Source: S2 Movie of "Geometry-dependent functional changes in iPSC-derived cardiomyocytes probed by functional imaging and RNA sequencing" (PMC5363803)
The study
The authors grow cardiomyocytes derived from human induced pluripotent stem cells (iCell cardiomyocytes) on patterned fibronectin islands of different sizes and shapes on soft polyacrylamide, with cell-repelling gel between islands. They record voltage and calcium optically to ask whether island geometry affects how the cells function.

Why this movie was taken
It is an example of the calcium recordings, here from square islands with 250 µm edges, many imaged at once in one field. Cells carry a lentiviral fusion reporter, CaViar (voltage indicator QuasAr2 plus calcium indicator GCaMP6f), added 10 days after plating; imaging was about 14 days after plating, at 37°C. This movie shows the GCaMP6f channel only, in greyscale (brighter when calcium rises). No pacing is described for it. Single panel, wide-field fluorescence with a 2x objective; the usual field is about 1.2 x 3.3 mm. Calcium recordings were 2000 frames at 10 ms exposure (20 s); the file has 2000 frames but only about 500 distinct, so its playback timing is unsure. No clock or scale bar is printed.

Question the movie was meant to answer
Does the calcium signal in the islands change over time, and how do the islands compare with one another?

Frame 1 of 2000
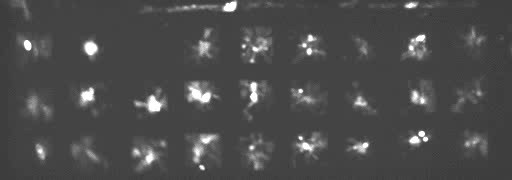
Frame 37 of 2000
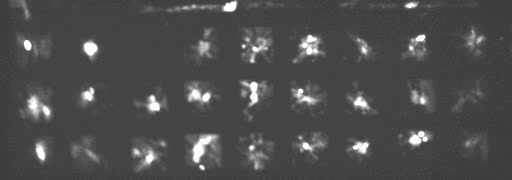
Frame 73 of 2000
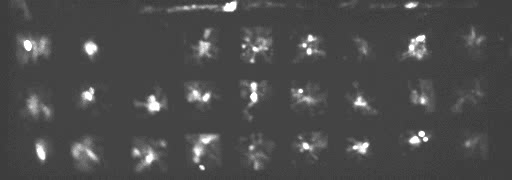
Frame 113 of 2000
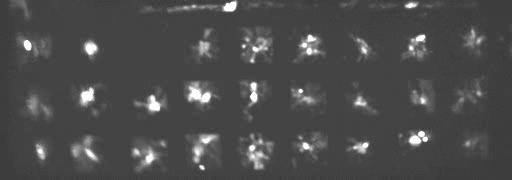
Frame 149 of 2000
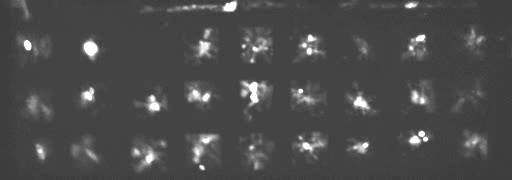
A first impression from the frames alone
A fixed gradient in calcium-transient duration inside one coupled island. Seen: in the kymograph all cells along the line brighten at essentially the same moment on every one of 14 beats, but one side returns to rest clearly earlier. The notes measure about 30 frames above half height at the edge against 46 to 52 elsewhere, and the difference holds in unclipped regions. Known: gap-junction coupling normally evens out action potential duration over distances shorter than a 250 micrometre square. Inference: either repolarisation differs despite shared activation (weak coupling, mixed cell maturity or subtype), or voltage is uniform and only SERCA/exchanger clearance differs locally. The second would mean calcium handling is set cell by cell under a common trigger.

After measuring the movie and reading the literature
Calcium falls sooner in one island corner
In one small square of beating human stem-cell heart muscle, calcium in one corner fell to half about 40% sooner than in the main mass on 12 of 12 beats, while the averaged voltage there ended at the same time as elsewhere, although contraction and voltage noise keep the cause open.

Limits first. Voltage and calcium were filmed one after the other, contraction was not blocked, and this island was not stained. A block-wise test over 11 islands did not show calcium to be generally more variable than voltage: APD50 spread was larger than calcium spread in 8 of 11. In this island APD75 and CTD75 varied equally. The claim therefore covers 1 island.

Coupled heart cells share current, so they should start and end each electrical beat together. Calcium need not follow. In this island the upper-right corner fell to half height after 28-33 file frames, against 51 in a never-clipped part of the main lobe, on 12 of 12 beats. It is a corner patch rather than a gradient, and a lower-left patch rises 4-5 frames late. Relative calcium rise is similar in corner and lobe, ground beside the island is almost dark, and a dim control strip keeps the lobe's waveform. The difference is not simply brightness, clipping or scatter.

S1 shows the same cells in voltage. Averaged over 14 beats, 8 of 8 regions rise together and reach 80% repolarisation within 145-148 S1 frames. The far corner also has a normal APD50, while its calcium is short. One other region has an APD50 as low as the edge patch but long calcium. Against this, the edge patch has a sagging early plateau (APD30 58 against 77-95), and APD50 and calcium duration correlate by pixel (0.37). A local plateau difference is a live rival.

Movement is the other. A uniform shift of over 5 pixels would be needed, and fits give about 1.1 or less. In 12 motion simulations the edge patch never fell below 46. The far patch could be mimicked at three times the measured motion with x reversed, and the fitted direction differs between channels. Focus motion is untested.

I favour local calcium handling under a largely shared voltage, at about even odds. That is inference; no protein is identified.

In calcium alone, 3 of 18 measurable islands show a roughly twofold spread and 15 are more uniform. The opened figures (Fig 2, S3, S4, S6, S9, S11) show island averages, amplitude or simulations, not duration within an island. The nearest opened paper, PMC4290493, already reports 30-60% differences in calcium decay between adjacent mouse heart cells; PMC4700458 reports regional voltage differences in stem-cell clusters. What is left is one human stem-cell case with a matching voltage map. Absolute times are unsure because figure axes and Methods disagree.

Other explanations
1. Local plateau-voltage difference (about 25%). For: edge APD30 58±4; overlap of the lowest-APD50 spot (x38-48, y94-104) with part of the short-calcium patch; rho 0.37-0.49. Against: far patch APD50 120±5, APD80 equal in 8 of 8 regions, right-inner counterexample.
2. Contraction moving cells out of the region (about 15%). For: centre/ring voltage residual. In simulation the far patch reaches 26.8 and 30.4 at three times the measured motion with x reversed, and fitted x motion in this corner has opposite signs in voltage and calcium, so its direction is unsure. Against: uniform shifts of 5.5 and 5.2 pixels are needed, fits give about 1.1 or less; the edge patch stays at or above 46.2 in all 12 motion simulations against 28.3 observed. Focus motion untested.
3. Clipping, display scaling, indicator saturation, compression (about 5%). Against: unclipped lobe, similar dF/F0, dim control strip.
4. Non-myocytes or another myocyte subtype in the corner (about 5%). Prompt rise in both channels argues against passive cells; no staining.

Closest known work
Nearest: PMC4290493 (opened in passages): adjacent myocytes in intact mouse heart differ by 30-60% in calcium decay constant. Same: neighbouring, jointly activated heart cells differ in calcium kinetics. Differs: adult mouse, confocal dye imaging; no paired voltage map in the passages read.
PMC4700458 (opened in passages): AP duration forms regions within hESC-CM clusters, similar over about 100 µm and different over about 1 mm. Same: heterogeneity inside coupled stem-cell cardiomyocytes. Differs: voltage, larger scale.
Not opened: PMC6078349 (simultaneous voltage and calcium in hiPSC-CM); PMC12259345 (model of coupling and variability).
Left as new: one human iPSC-derived island with a fixed short-calcium corner and a non-simultaneous voltage map of the same cells.

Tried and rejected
Rejected as the main cause: scattered light, clipping and indicator range, motion of the measured size for the edge patch.
Came out against a wider claim (11 islands with both channels): APD50 repeatable spread exceeds CTD50 spread in 8 of 11, is smaller in 3 of 11; APD75 SD is below CTD75 SD in 6 of 11. So 'voltage uniform, calcium not' is not established across islands, and block-wise it is not clear in this island.
Not informative: principal components (second calcium component not explained by intensity gradient, R2 about 0, unclipped pixels only). Motion fits can be confounded by true waveform differences.
Across 18 islands median CTD50 rises with beat period (rho 0.78), which cannot explain a difference within one island. Nine of 27 grid positions, one of them empty of visible cells, were skipped for irregular automated beat detection.
Correction: the earlier draft miscounted the skipped positions.

